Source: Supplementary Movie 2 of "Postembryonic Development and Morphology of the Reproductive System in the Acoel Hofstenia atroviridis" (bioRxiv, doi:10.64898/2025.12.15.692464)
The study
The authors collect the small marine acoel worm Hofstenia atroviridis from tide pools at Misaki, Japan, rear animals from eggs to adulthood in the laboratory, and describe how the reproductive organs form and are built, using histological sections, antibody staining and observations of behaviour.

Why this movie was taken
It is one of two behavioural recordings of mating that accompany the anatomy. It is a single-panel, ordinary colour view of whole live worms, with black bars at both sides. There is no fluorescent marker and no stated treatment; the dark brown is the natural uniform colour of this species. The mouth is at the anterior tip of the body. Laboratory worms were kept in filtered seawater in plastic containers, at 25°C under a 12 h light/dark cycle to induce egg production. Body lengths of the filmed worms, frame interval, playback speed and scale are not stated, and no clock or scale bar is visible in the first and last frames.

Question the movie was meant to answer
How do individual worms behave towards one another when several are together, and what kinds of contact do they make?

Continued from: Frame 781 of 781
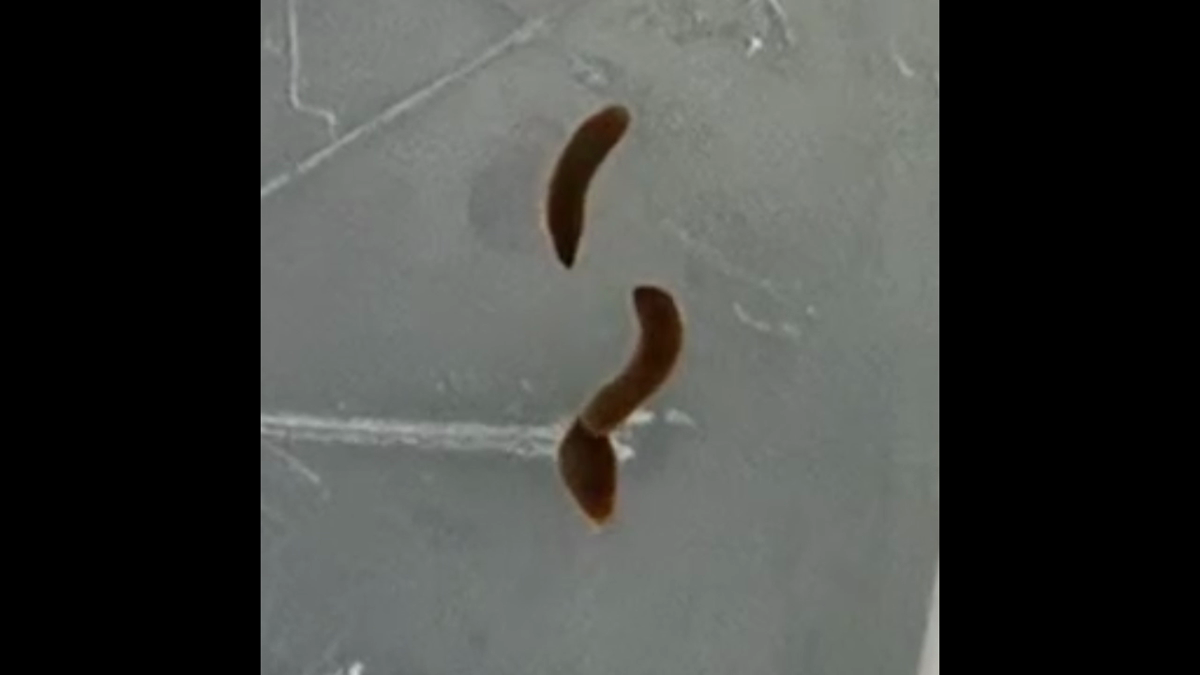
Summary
These three *Hofstenia atroviridis* probably move by ciliary gliding, with circular muscle lengthening the body and longitudinal muscle bending or shortening it. With no clock, times are frame numbers. At frame 1 two worms touched in a V and a third lay apart. By 59 the pair formed a probable head-to-tail ring, each broad end following the other's rear, and it circled anticlockwise to about 357. Its fit varied: it tightened to about 121, loosened from about 151, one head lifted and returned (211–309), then the other loosened (from about 345). From about 59 the third worm crept slowly towards the ring; it drew back slightly after 350, then lunged onto one partner at about 383–395, when the ring was already opening. All three tangled (511–581), and close pairings changed. By 715 one worm was leaving, and it was clear of the others by 739. At 781 another laid its probable head over the third worm's rear. Contacts were repeated and changeable, with no lasting attachment seen. Heads were inferred from shape and travel, and identities within the tangle are less certain.

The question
The movie answers this partly. It clearly shows that worms approach, curl around, follow, climb over and leave one another. Contacts include a sustained reciprocal ring (59–357), a newcomer overrunning one member (383–413), a three-worm tangle with changing pairings (511–655), a brief crossing (655–715) and one-sided head-to-tail overlap (781). The authors label such rings as mating rings and this movie as reciprocal and unilateral mating together, with newcomers not forcing a ring apart; the ring's early loosening and the third worm's lunge onto only one member are consistent with that. In *Hofstenia* a needle-bearing penis opens just behind the mouth, and in *H. miamia* it injects sperm through the skin (PMC13004597), so the lunge could be a penis stab or a bite. No penis, insertion, sperm transfer or definite bite is visible, because the contact surfaces are hidden. One encounter among three worms cannot show which behaviours are typical.

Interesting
First, the ring kept turning anticlockwise (59–357), and the ring in the authors' other movie turns the same way on screen. This could reflect a bias in bending or simply how each first contact formed. The direction is clear, a bias very uncertain from two rings. Scoring many pairs from a known viewing side would test it.

Second, the third worm crept in for nearly 300 frames and then joined an existing pair, whereas a worm lying farther from the ring in the other movie did not join it. Contact cues or chemicals from mating worms might attract close neighbours, but chance is possible; my confidence is low. Offering a worm water from paired, single or no worms would test attraction.

Third, one worm's front became long and pale while its rear narrowed under its neighbours (413–511). Stretching may spread the pigmented tissue while a grip holds the rear. The shape change is clear, but a grip is only moderately likely. Filming from below at high magnification could reveal mouth or penis contact, and examining the worms afterwards for wounds or labelled sperm would separate biting from mating.

